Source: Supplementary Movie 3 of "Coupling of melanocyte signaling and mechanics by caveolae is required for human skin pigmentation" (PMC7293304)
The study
The authors examine caveolae, small cup-shaped invaginations of the plasma membrane, in normal human epidermal melanocytes (pigment cells). They deplete caveolin-1 (Cav1), a protein needed to build caveolae, by siRNA, and test signalling, cell shape, contacts with keratinocytes and pigment transfer.

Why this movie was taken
It is the Cav1-depleted half of a pair; Supplementary Movie 2 shows the control-siRNA condition. Primary human melanocytes were transfected twice with Cav1 siRNA (3 days in total) and co-cultured with untreated human keratinocytes for 14 h before imaging. The movie was used to draw the melanocyte's boundary over time, in a situation without direct keratinocyte contact. Single panel, trans-illumination (transmitted light), 40× dry objective, no fluorescent marker. One image every 5 min for 4 h (49 frames); the printed clock runs from 00:00 to 04:00 (h:min). Scale bar 20 µm.

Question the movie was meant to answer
How do the shape and outline of a Cav1-siRNA melanocyte behave over 4 h in co-culture with keratinocytes, when it is not directly touched by them?

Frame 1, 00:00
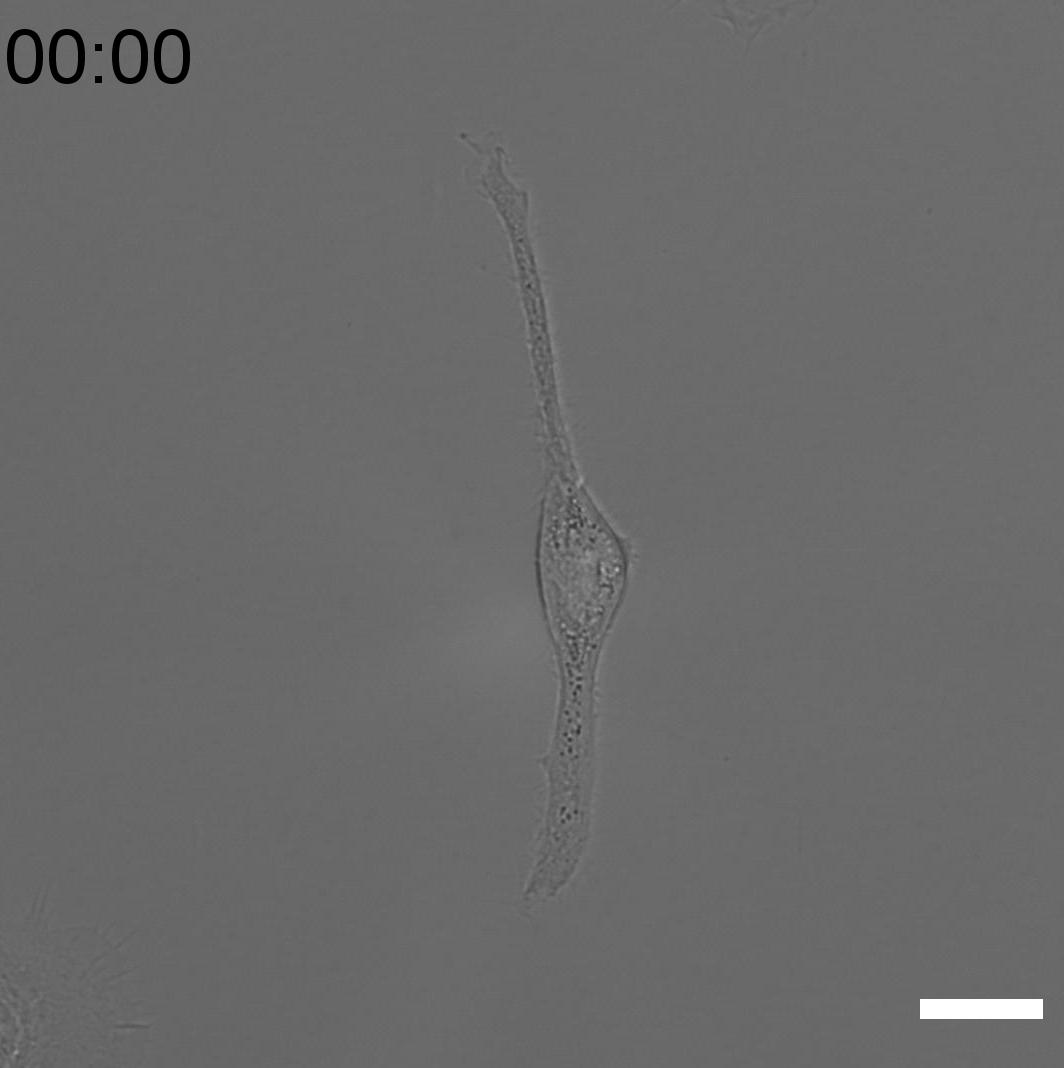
This human melanocyte is a pigment cell that normally extends dendrites among keratinocytes and passes melanin to them. Microtubules probably support the dendrites, while cortical actin and adhesions set the outline and drive protrusion at the tips. Melanosomes move on both: in cultured mouse melanocytes, myosin-Va on dynamic actin spreads them outward and microtubules bring them back [PMC4131108]. Caveolae, which need Cav1, are known from other work to buffer membrane tension [PMC5552771] and organise signalling at the plasma membrane. They are far too small to see here, so the test is indirect: with Cav1 depleted, does the cell still remodel its outline when keratinocytes share the medium but do not touch it?

At the start the cell is well spread and bipolar, about 125 µm from tip to tip. Two opposite processes leave a spindle-shaped body whose paler centre is probably the nucleus. The longer process is slender and ends in a small, ragged, flattened tip; the shorter one is broader, with a thin, nearly granule-free end. Both tips look like actin-rich protrusive zones, though one frame cannot show whether they are advancing or retracting. Dark granules, probably pigmented melanosomes, cluster near the nucleus and line up along the broader process, as if on cytoskeletal tracks running its length, which could be actin or microtubules. Fine spikes fringe the edges. Other cells, of uncertain type, lie well away, so no contact is visible.

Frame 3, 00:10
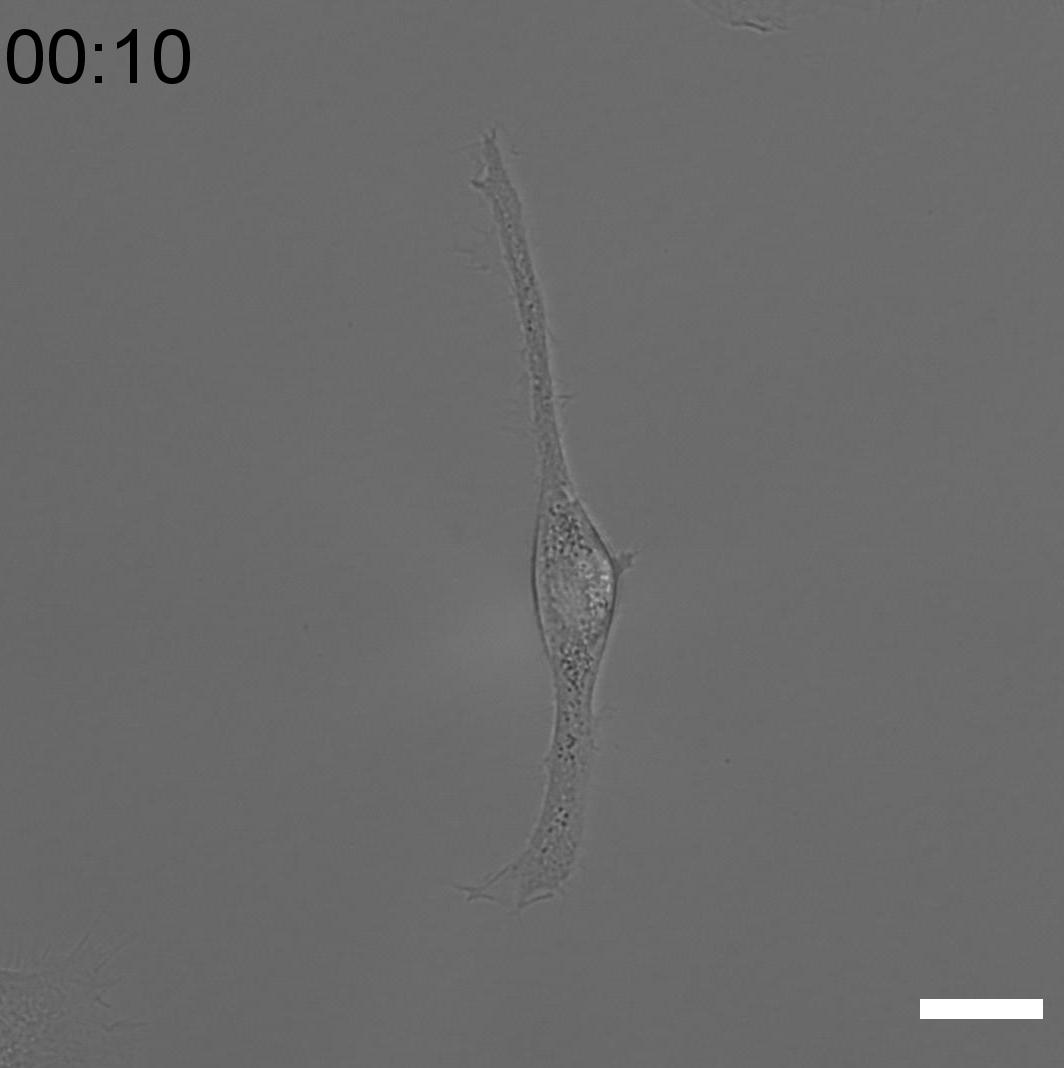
The melanocyte is remodelling its outline actively with no cell touching it, so Cav1 depletion has not frozen its surface. The broader process sends out thin spikes beside its tip by 00:05. By 00:10 a thin sheet joins them into a branch reaching about 10 µm sideways, the sequence expected when actin filopodia lead and a lamella fills in behind.

The slender process rearranges its tip, losing one prong and keeping another, with little net change in length, while fine spikes come and go along its shaft. On the flank of the cell body a ragged stub of about 4 µm now stands out. Its end has hardly moved while the edge beside it has drawn in by about 2 µm, so it is probably an adhesion holding during local contraction as much as new protrusion.

The pigment granules have rearranged around the nucleus but stay sparse in the new branch, and 5 min gaps are too long to follow individual ones.

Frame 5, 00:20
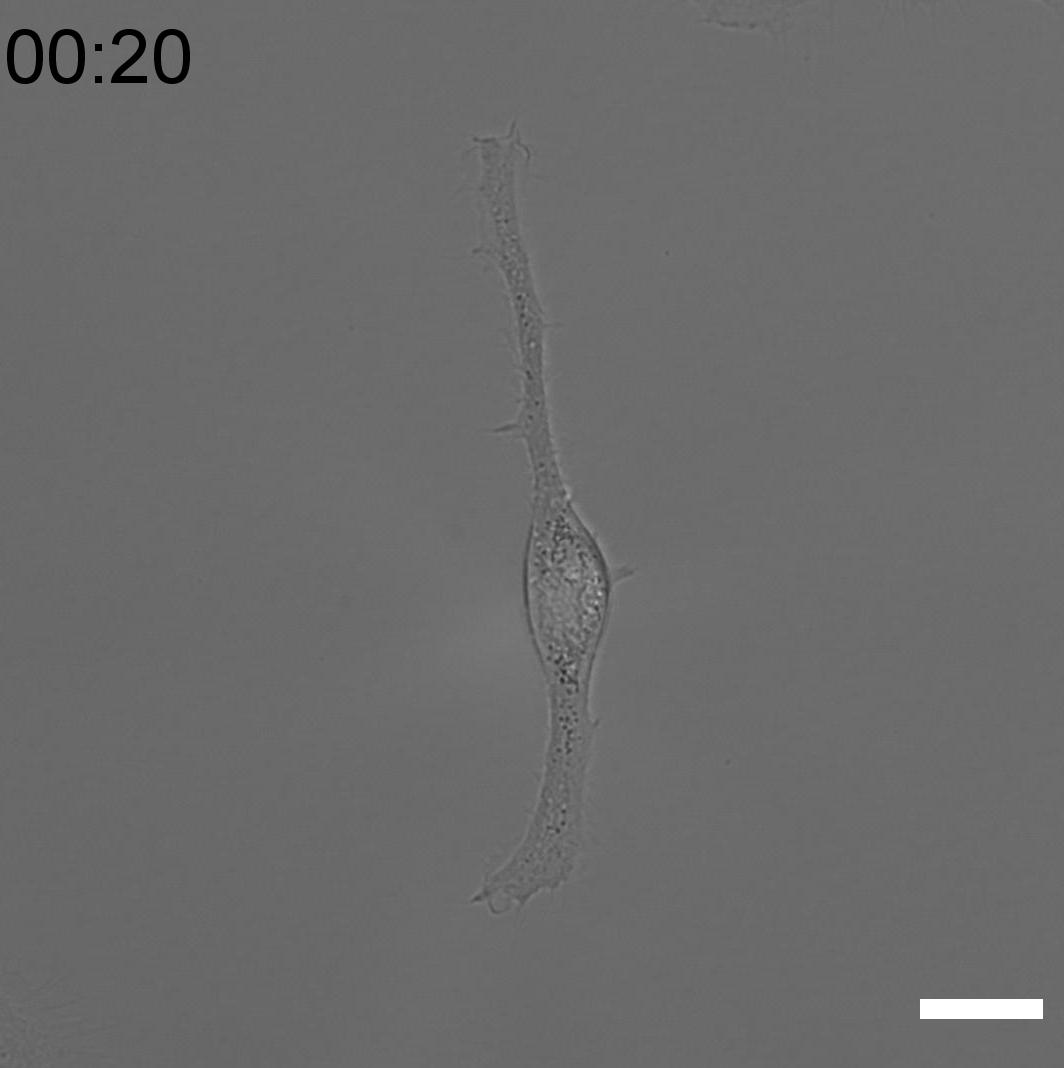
The Cav1-depleted melanocyte is widening its two ends rather than lengthening them, with tip-to-tip length nearly constant. The slender process throws out sideways spikes at its tip by 00:15, and by 00:20 its end is a blunt, flattened pad about 5 µm across, with spikes at its corners. At the broader process the side branch pulls back 2–3 µm while the sheet behind it fills in, leaving one ragged lamella that still points to the same side. Actin-driven spreading, balanced by contraction and limited adhesion, would probably produce this; whether the cell will use that side again cannot yet be told.

The flank stub thins from a ragged fan into a straight spike as the cell body shifts about 1 µm away from it. The angular corner at its base rounds out, suggesting that traction there has eased. Its end slides about 2 µm along the flank, so it was not a fully fixed anchor. On the opposite side, near the neck of the slender process, a cluster of fine spikes gives way to one sturdier spike of about 6 µm, with no sheet behind it yet.

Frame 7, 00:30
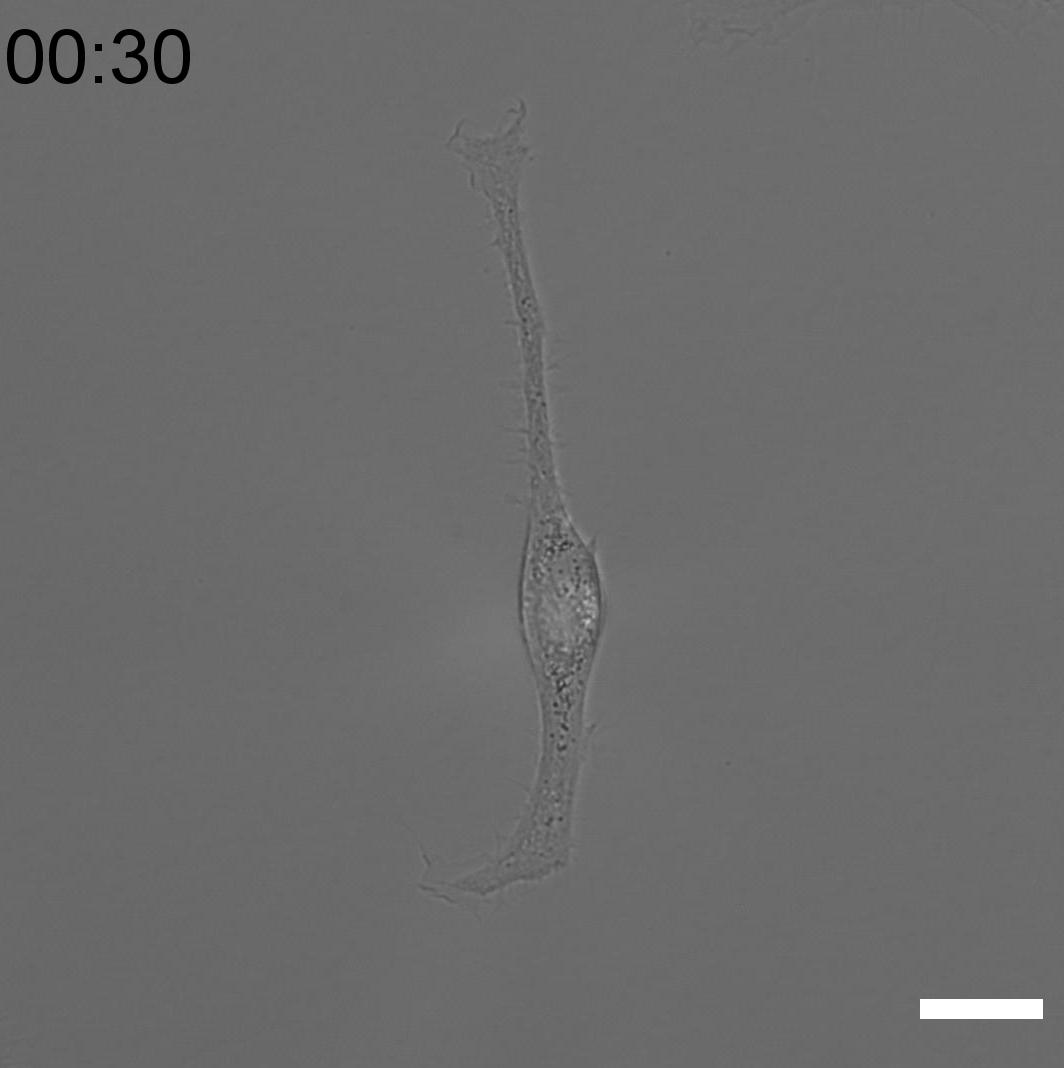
The Cav1-depleted melanocyte turns its broader process sideways and spreads the opposite end into a fan. The broader process pushes a narrow arm about 7 µm outward by 00:25, then slows to 1–2 µm as its tip sprouts spikes. Meanwhile the corner on its other side withdraws 3–4 µm, so the leading edge is redirected rather than simply enlarged. The arm points the same way as the earlier prong, so the cell has returned to that side.

The slender process sends out two horn-like spikes, the longer reaching 3–4 µm beyond its earlier spikes, and flares between them, although the sheet's own edge gains little ground. The shaft behind it narrows. Actin protrusion at the tip with contraction behind it would probably give this shape. The cell body shifts 3–4 µm toward the broader process, lengthening the slender one, while the tip-to-tip span changes by only a few micrometres.

Both sturdy side spikes have essentially gone by 00:25, and neither became a branch; a short new spike stands on the flank nearer the slender process by 00:30. The fine spikes lining the slender shaft by 00:30 could be new filopodia or retraction fibres left as it thins.

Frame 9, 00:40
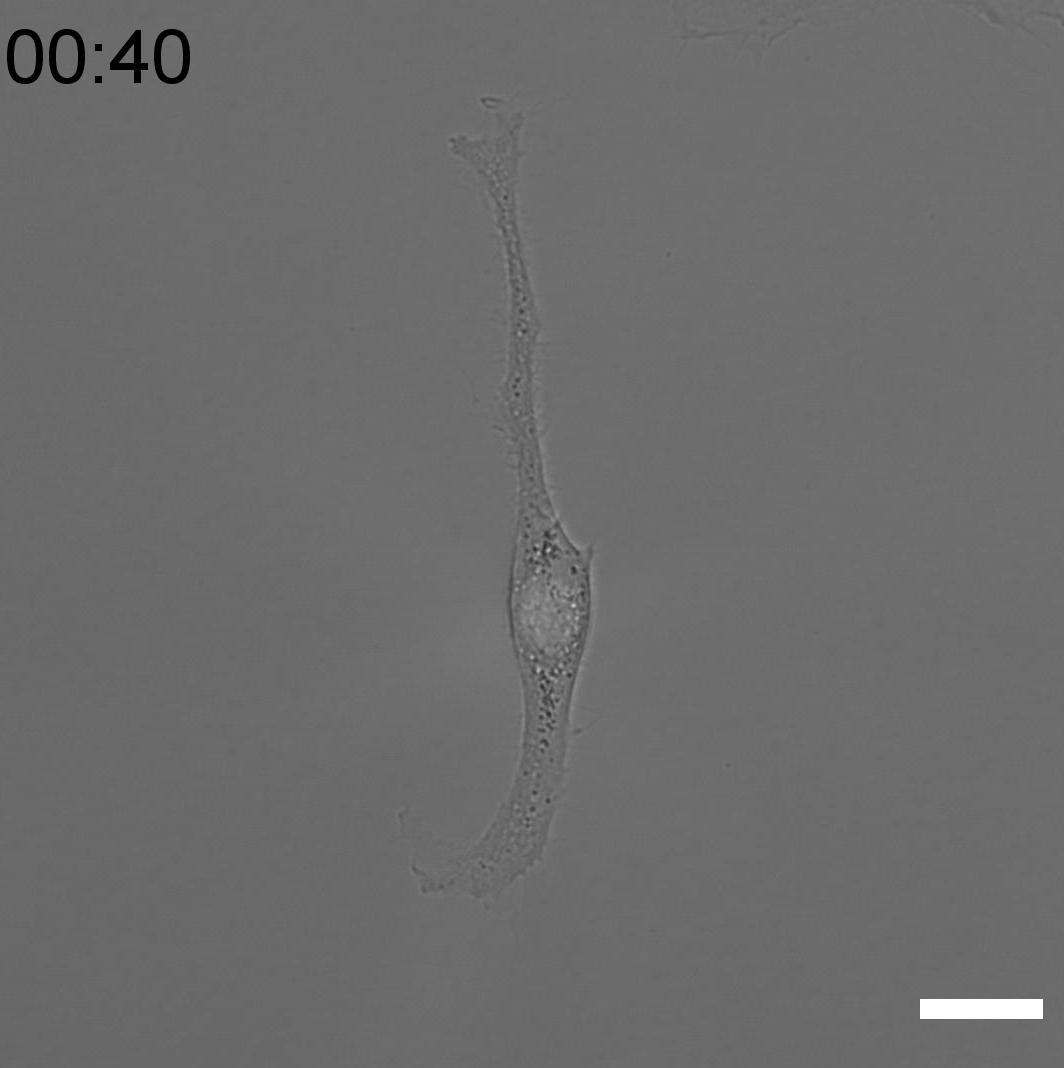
The Cav1-depleted melanocyte consolidates its turn, moving cytoplasm sideways toward the new arm. The broader process fills the angle behind the arm into a lamella, its inner side spanned by a thin veil between spikes, while its opposite corner withdraws another 4–5 µm. The arm's tip advances little, so the change is mainly filling and redirection.

The cell body follows by nearly 2 µm, but the flank corner beside the slender process stays almost in place. The short spike there becomes, by 00:40, a sharp horn with an inward-curving edge, probably because an adhesion holds it against cortical tension.

The slender process keeps its flared tip with almost no net advance, though its horns reshape. Along its shaft, a webbed spike at 00:35 gives way to a low, granule-containing swelling at 00:40. Long spikes on that side, toward which the shaft is moving, favour filopodia there; retraction fibres remain possible on the other side.

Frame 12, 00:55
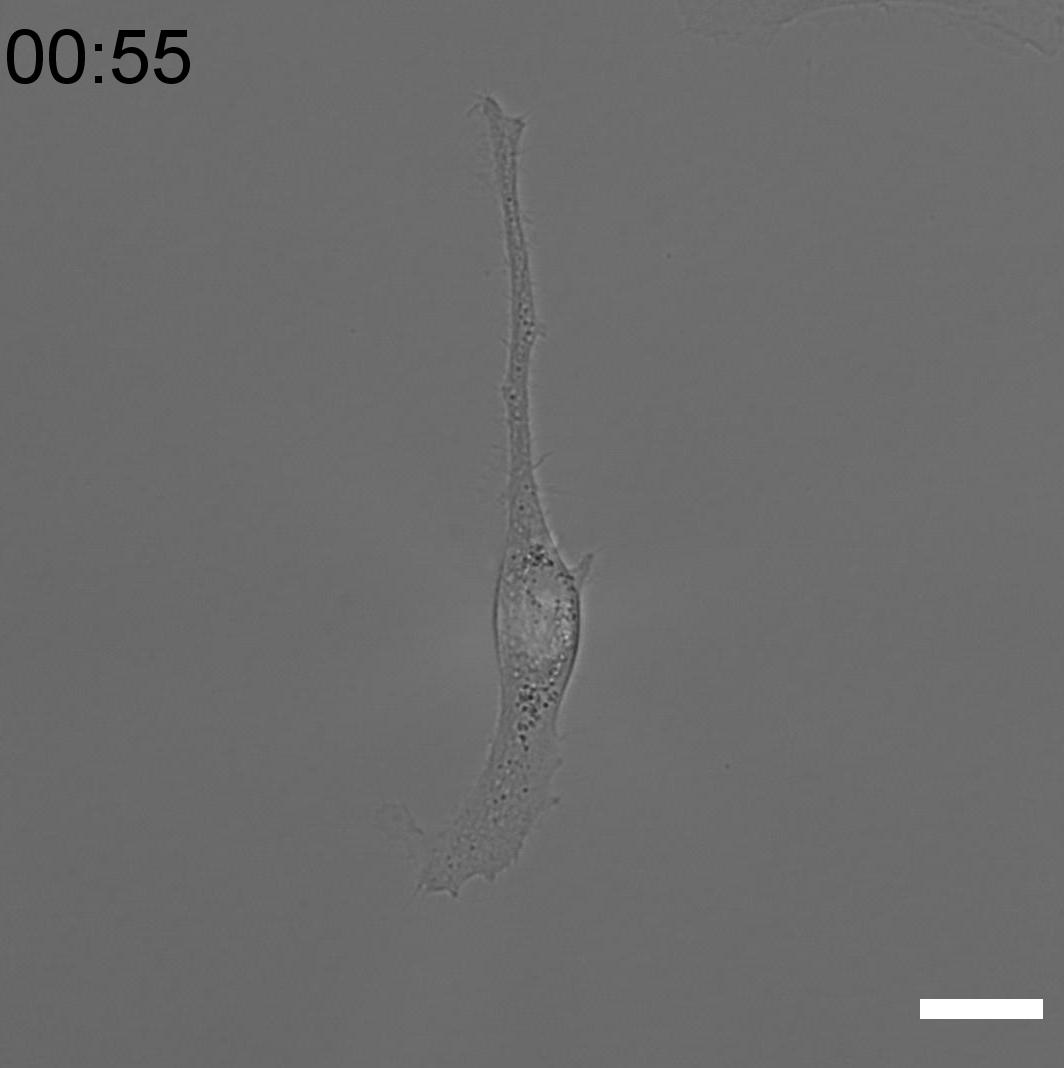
The Cav1-depleted melanocyte feeds more material into its broader process, for now, while trimming the opposite end. The inner side of the broader process moves out by about 4 µm and the earlier arm merges into a wide, sloping lamella. From that side a slim spike stands out at 00:50, and by 00:55 a very thin, round-edged sheet lies there, probably actin-driven. The opposite corner keeps withdrawing, and the end becomes scalloped between pointed tips, as if adhesions hold the points while contraction draws in the edge between them. Its far limit barely advances.

The slender process loses one horn by 00:50, narrowing its flared end from about 12 to 7 µm without shortening, so its tip probably remains anchored.

The nucleus and perinuclear granules shift about 2 µm toward the broader process. The flank horn lengthens into a 4 µm strand while its end stays within about 1 µm. This supports an adhesion paying out a tether as the body leaves, rather than active outgrowth.

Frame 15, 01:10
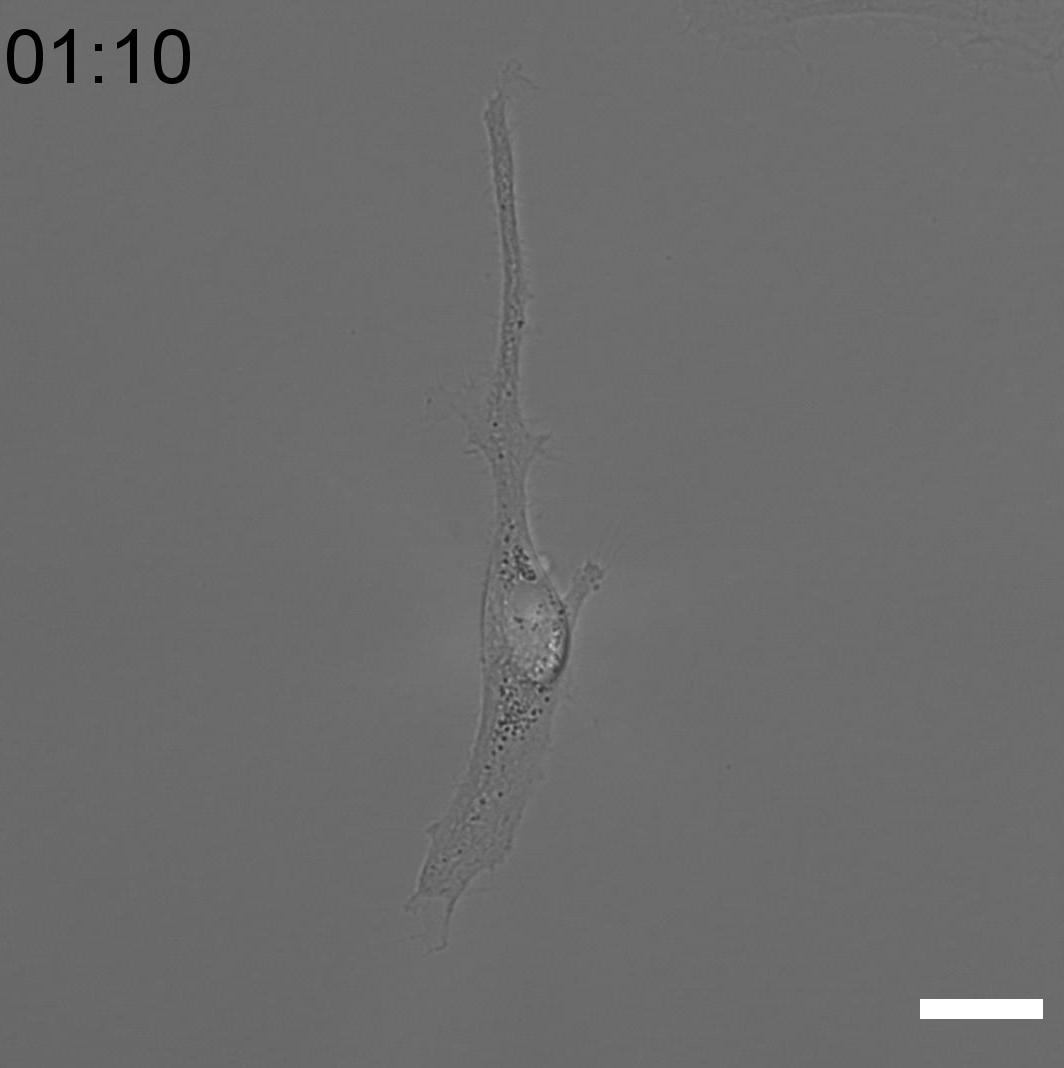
The Cav1-depleted melanocyte abandons its sideways turn and opens new protrusion sites along its length. The thin sheet beside the broader process shrinks to a narrow arm by 01:00 and is largely gone by 01:10, so the material fed to that side did not secure a lasting branch. The process straightens, and its far end extends a fine spike about 8 µm long.

Near the neck of the slender process, a spike at 01:00 is followed by fringed flares on both sides at 01:05; by 01:10 one flare reaches about 10 µm as a very thin sheet. Local actin assembly probably drives this away from the tip, which narrows but puts out a faint veil.

The flank strand nearly doubles to about 8 µm, mainly because the cell body leaves by about 4 µm while its end stays within about 2 µm. That end, however, becomes a granule-containing club with fine spikes, so it is no longer just a passive tether and may be an incipient branch.

